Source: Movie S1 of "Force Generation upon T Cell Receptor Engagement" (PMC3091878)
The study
The authors bring single primary human CD4+ T cells into contact with a model antigen-presenting cell, an antibody-coated 2.8 µm bead on a biomembrane force probe, and examine the cell's mechanical behaviour and intracellular calcium when chosen surface receptors are engaged.

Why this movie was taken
It is a representative experiment with a bead coated with anti-CD3 antibody, which binds the T cell receptor complex. Left panel, brightfield: a T cell held by a micropipette on the left; on the right, the bead attached to a red blood cell held by a second micropipette. The red blood cell acts as a soft spring whose change in length reports force along the probe axis. The right pipette brings the bead to the cell and is not moved once contact is achieved. Right panel, false colour: the fura-2 ratio (340/380 nm excitation) in the T cell, which rises with intracellular calcium; the colour scale is not given. One frame every 4 s, 106 frames, about 7 min. Scale bar 5 µm.

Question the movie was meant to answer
After contact with the bead, do the shape of the T cell, the position of the bead, the shape of the red blood cell and the calcium signal change, and if so when and how?

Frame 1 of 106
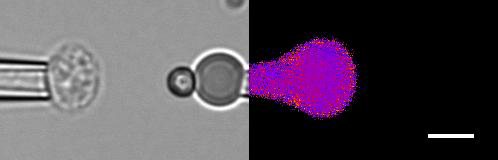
The T cell is at rest, its receptors not yet engaged: several micrometres of medium still separate it from the anti-CD3 bead. Normally, a CD4+ T cell scans antigen-presenting cells with its T cell receptor. Receptor engagement triggers phosphorylation of the CD3 chains and ZAP-70 activation, then PLCγ1 makes IP3, which empties ER calcium stores and opens Orai channels in the plasma membrane. The same signalling rebuilds cortical actin, letting the cell push against and pull on its partner. Here the bead replaces the partner and bypasses antigen recognition by binding CD3 directly. The red blood cell, tensed by pipette suction, is the force sensor: pushing should compress it and pulling should stretch it.

The T cell body is compact and slightly flattened against the pipette mouth, with a granular interior and no visible protrusion toward the bead. Suction holds a tongue of dye-filled cytoplasm inside the pipette. The red blood cell is nearly round, giving the unloaded reference shape. The fura-2 ratio is fairly even across the cell body, probably resting calcium, though without a scale it serves only as a baseline. The speckled extremes at the rim are probably ratio noise where dye signal is weak, not local calcium entry.

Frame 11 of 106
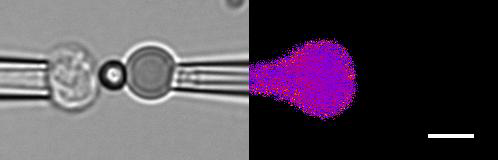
The anti-CD3 bead has just reached the T cell, so the cell is passing from rest to possible receptor engagement. The right pipette carried the bead across the gap in about 40 s, and the bead now meets, or almost meets, the free cell surface. Any contact is only seconds old, and CD3 binding cannot be seen directly. The red blood cell is still nearly round, so no clear push or pull has loaded the spring.

The T cell sent out no protrusion during the approach; its coarser interior texture comes with refocusing and need not mean reorganisation. The fura-2 ratio stayed even, with no sustained rise, which supports reading it as a resting baseline: neither pipette holding nor the approaching bead was enough to raise calcium. Silence now is expected even if receptors are binding, because in other T cell experiments proximal signalling and store release usually take seconds to tens of seconds to raise cytosolic calcium.

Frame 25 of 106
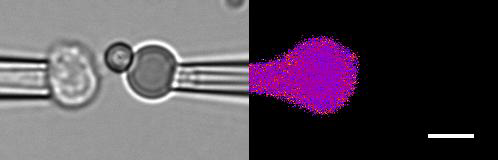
The T cell is now pushing the bead away, very probably with an actin-driven protrusion set off by CD3 engagement. After contact the bead stayed nearly still for about 30 s. It then backed off by about 0.6 µm within 12 s, and over the next 16 s it was carried about 1.6 µm sideways around the red blood cell and through focus. A faint, pale extension now spans the gap from the cell surface toward the bead. The near face of the red blood cell has been pressed about 0.3 µm toward its pipette. With that pipette held still, the push most likely comes from the T cell. Because the bead is also sliding off axis, red blood cell shortening probably underreports the force.

The silent interval matches the latency of under a minute reported for other CD4+ T cells on anti-CD3 beads (PMC4753286), and fits receptor signalling switching on actin polymerisation, probably branched actin through Vav, Rac and WAVE. The fura-2 ratio shows no clear rise, so in this cell pushing begins before any detectable global calcium response and probably does not require one. A small local signal could still be missed.

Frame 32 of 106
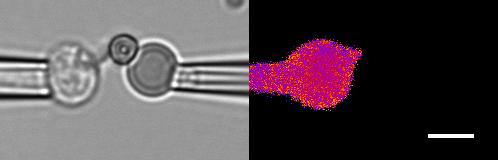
The T cell has now begun its calcium response: the fura-2 ratio drifts up slightly over about 12 s, then takes a modest step up across the whole cell body within one 4 s frame, roughly 85 s after first contact. The rise also reaches the cytoplasm held in the pipette and shows no gradient from the bead. This fits IP3 spreading from engaged receptors and releasing ER calcium, with Orai entry probably joining, though the ratio cannot separate the two sources.

The protrusion is already well formed. The cell surface first draws out into a blunt corner facing the bead, then a narrow, dye-containing process about 2 µm long reaches to it. The bead swings back toward the axis and out of focus, then is displaced sideways again as calcium starts to climb. The red blood cell shows little further deformation, so axial force is hard to judge. Pushing began some 50 s before this step, strengthening the case that a global calcium rise is not needed to start it, though calcium may modify what follows.

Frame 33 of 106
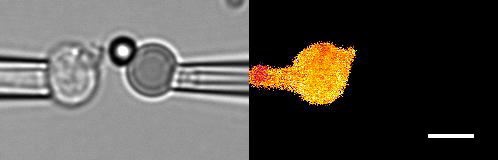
The T cell's calcium response now takes off, with the fura-2 ratio climbing steeply throughout the cell body and protrusion within 4 s, several times more than the step before it. Such speed fits regenerative IP3-receptor release from the ER, probably with Orai entry adding to it. The far end of the cytoplasmic tongue in the pipette stays lower, perhaps because it lies far from the release sites and is sealed from the bath. A patch of the body is also lower, but it was before the rise, so it need not mark a wave.

The protrusion persists as an irregular stub, while its thin link to the bead is no longer resolved as the bead shifts focus; detachment cannot be inferred. Its apparent shortening is unreliable, since the whole dye outline shrinks, probably as calcium binding dims the 380 nm signal. The red blood cell barely changes, so the surge brings no immediate detectable axial pull.

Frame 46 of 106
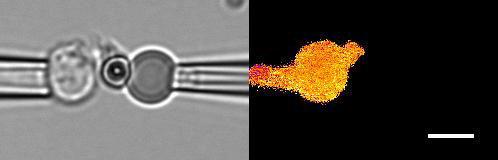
The T cell pushes the bead to its farthest point as calcium peaks, then lets it swing back while the protrusion keeps growing. The fura-2 ratio climbs for about 16 s more, stays high for roughly 20 s, then falls over the last 16 s to slightly below the level of frame 33, still part-way up the rise. PMCA and SERCA pumps, with mitochondrial uptake, are probably now outpacing ER release; continued Orai entry could sustain the remainder.

During the climb the bead is driven another 0.5 µm outward, to about 1.6 µm beyond its position at contact. Over the next 36 s, starting at the peak, it swings back about 1.3 µm toward the cell and 2.5 µm toward the axis, and the red blood cell recentres. The bead still sits about 0.4 µm farther out than at contact and the red blood cell is not stretched, so this is a slackening or redirected push rather than a demonstrated pull.

The dye-filled process fades into a blunt shoulder at the peak and reappears as calcium falls, but brightfield shows pale extensions persisting, so this is partly fura-2 dimming. Its larger size now, at a similar ratio, supports real growth, and it runs beside the bead.

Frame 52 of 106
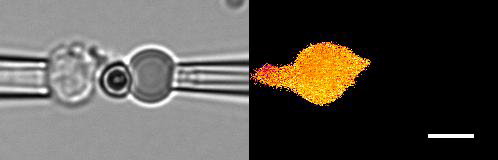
The T cell is turning its narrow protrusion into a broad, tapered outgrowth along the bead. The cleft between the knob and cell body fills within about 12-16 s, and the tip then sharpens and swings toward the bead. Branched actin probably drives this widening, perhaps to enlarge the receptor contact, but dye outlines cannot show whether membrane is wrapping the bead.

Meanwhile, the rear end of the cytoplasmic tongue, which had run beyond the imaged field, begins to draw into view. The cell may be drawing cytoplasm and membrane slack forward, or its cortex may be tightening; a drop in suction is also possible.

The bead moves about 1 µm sideways, away from the protrusion and across the axis, mostly in the first 12-16 s, then holds that position as it defocuses. This fits a lateral push. The red blood cell tilts slightly and by the end is about 0.2 µm shorter along the axis than before contact, so the cell is still pressing outward and axial pulling remains undemonstrated.

The fura-2 ratio dips slightly, then recovers to about its starting level. Calcium therefore stays well above rest, probably sustained by Orai entry, while remodelling continues.

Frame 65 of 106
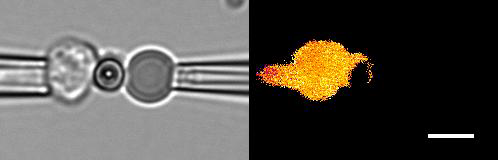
The T cell is now enclosing the anti-CD3 bead in a phagocytosis-like cup, and its outward push gives way. Its front face hollows to fit the bead between a narrow upper arm and a blunt lower lip. By about 36 s into the interval, a thin arc of fura-2 appears along the bead's far rim and then lengthens. The arc is probably the edge of a thin sheet whose connection to the upper arm is barely resolved. It appears as the ratio rises, so brighter 380 nm signal is unlikely to explain it, though dye light scattered by the bead could add to it. Branched actin probably zips membrane around the bead as it engages more receptors.

Over the last 24 s the bead moves about 0.8 µm toward the cell, passing its position at first contact, and back toward the axis. The red blood cell, still shortened by about 0.2 µm until the last few frames, recovers to near its unloaded length. The compression has therefore been released, and a net pull may be starting but is not yet shown. The cytoplasmic tongue withdraws a little further, partly perhaps because its thin end dims as the ratio rises.

Calcium falls again within about 16 s, then recovers to at least its earlier level, perhaps from alternating release and clearance.

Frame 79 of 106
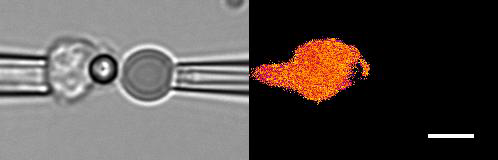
The T cell is now pulling the anti-CD3 bead inward while its cup thickens. The bead moves about 0.6 µm toward the cell and a similar distance sideways toward the upper arm, overlapping the cell's outline. The near face of the red blood cell follows by roughly 0.4 µm, nearly all within the first 36 s, while its pipette end stays put. The red blood cell is now about 0.2 µm longer than before contact, so the push has turned into a net pull. Actomyosin contraction and retrograde actin flow probably generate it, though the sideways motion and defocus limit force estimates.

The thin far arc joins the upper arm within about 20 s, and a pale fold over the same shoulder of the bead appears in brightfield, supporting a continuous sheet. The arc then thickens without extending much further, and the cavity narrows, so enclosure remains incomplete in this plane.

Calcium falls over the interval, with no lasting rebound yet, probably as clearance outpaces entry. Pulling therefore does not need rising calcium. The pipette tongue reaches further back again; recovering 380 nm signal may exaggerate this lengthening and the cup's thickening.

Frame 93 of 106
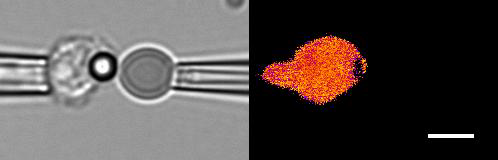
The T cell now brings its cup around to the far side of the anti-CD3 bead. The far arc extends to the lower lip within about 28 s, so for a few frames dye-filled cytoplasm encircles the cavity in this plane. This probably reflects continued actin-driven spreading along bound receptors. The lower link then fades and the arc shrinks as the ratio recovers; fura-2 dimming may contribute, so neither stable closure nor reopening is certain. The bead's attachment to the red blood cell also occupies its far pole, so a sheet could only pass over or under it, and complete engulfment is not shown.

The pull eases slightly at first, then builds again: from about 12 s into the interval the near face of the red blood cell is drawn roughly 0.2 µm farther toward the T cell, and the cup's far edge retracts slightly late on. The bead itself moves mainly sideways and out of focus.

The pipette tongue withdraws about 1 µm although calcium ends no higher than it began, so dimming cannot explain it; cytoplasm is probably moving into the fuller body. Calcium rises briefly, falls to a minimum at about 36 s, then partly rebounds, consistent with fluctuating release, entry and clearance.

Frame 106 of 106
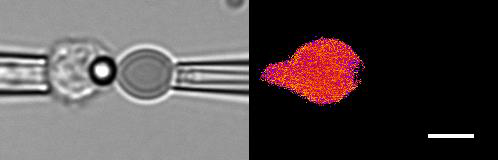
The T cell is still pulling on the anti-CD3 bead as the movie ends, while the thin far part of its cup fails to persist. Dye encircles the cavity again for about 16 s, then the lower link opens and the cup is left as two ragged lips. Calcium is falling as this opening appears, which should brighten the 380 nm signal, so dimming cannot explain it. The sheet has probably thinned, retracted or left focus, and stable engulfment now looks unlikely.

The near face of the red blood cell is drawn about 0.2 µm farther over the interval, leaving the red blood cell about 0.5 µm longer than before contact, and the cup's front edge draws back in the last frames, consistent with continued actomyosin contraction. The bead hardly advances along the axis but swings about 0.5 µm back toward it.

Calcium drops for about 36 s, then recovers slightly, so pulling strengthens without a new calcium surge. Overall, this cell pushes first, then raises calcium, then cups and pulls the bead.

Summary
A CD4+ T cell converts CD3 engagement into calcium signalling and into actin-driven mechanical work. Until the anti-CD3 bead arrived at about 40 s, the cell stayed compact with an even fura-2 ratio. About 30 s after contact it began pushing the bead away, very probably by actin polymerisation, and a narrow protrusion then extended to the bead. Calcium began rising at about 124 s, surged throughout the cell at 128 s, and peaked at about 145-165 s, which fits ER release with probable Orai entry. The bead was pushed farthest, about 1.6 µm outward, as calcium reached its peak. Calcium then fell and fluctuated, ending above rest.

From about 180 s the protrusion broadened along the bead while the cell still pressed outward. By about 240-256 s it had become a phagocytosis-like cup, with a thin arc of dye on the bead's far rim. The push ended at the same time: the red blood cell passed its unloaded length at about 256-260 s and was then stretched, increasingly but unevenly, until 420 s, probably by actomyosin contraction and retrograde actin flow. The far part of the cup closed only briefly in this view and finally opened.

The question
All four change, in sequence. The T cell extends a protrusion (frames 25-32), broadens it (46-52), and forms a cup (65-93) that is partly lost by frame 106. The bead is pushed outward and sideways from frame 19, farthest near frame 37, and moves toward the cell past its contact position from about frame 61. The red blood cell is pressed back from frame 19, is still about 0.2 µm short at frames 50-63, about 0.2 µm longer than at rest by frame 79, and about 0.5 µm longer at 106. Calcium rises at frames 32-33, after pushing starts, peaks before frame 46, then declines unevenly. The movie answers order and timing clearly for this cell, but force only partly because the bead slides off axis and through focus. CD3 specificity is untested here; in reported work anti-MHC-I beads did not produce these phases (PMC4753286).

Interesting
1. The T cell nearly engulfs the bead, although anti-CD3 alone is reported to give tube-like protrusions and cups are reported when LFA-1 is also engaged (PMC4753286). In the companion movies, another anti-CD3 cell facing a stationary probe also ends with a cup, whereas cells whose probe is withdrawn grow long tubes. A resisting target may therefore turn a tube into a cup, which is a guess. The cup is fairly certain, the far sheet less so, because it lies on the bead's rim and may leave focus or include scattered dye light. Holding or withdrawing the probe on matched cells, with three-dimensional imaging of membrane and F-actin, would test this.

2. The cytoplasmic tongue withdraws from the pipette, by about 1 µm late on, without a matching calcium rise. The activated cell may be raising cortical tension or drawing in reserve cytoplasm and membrane. The withdrawal is fairly certain, the cause not. Suction should be logged, and cortical tension measured with and without myosin II inhibition.

3. Force and global calcium are not matched: pushing starts before the rise, as it also does in two companion anti-CD3 cells, and pulling strengthens while calcium is lower. Actin may respond directly to proximal receptor signalling, with calcium only permitting or tuning it. The timing is clear, the independence is a guess. BAPTA loading or Orai block during the force measurement would test it, together with local calcium imaging.

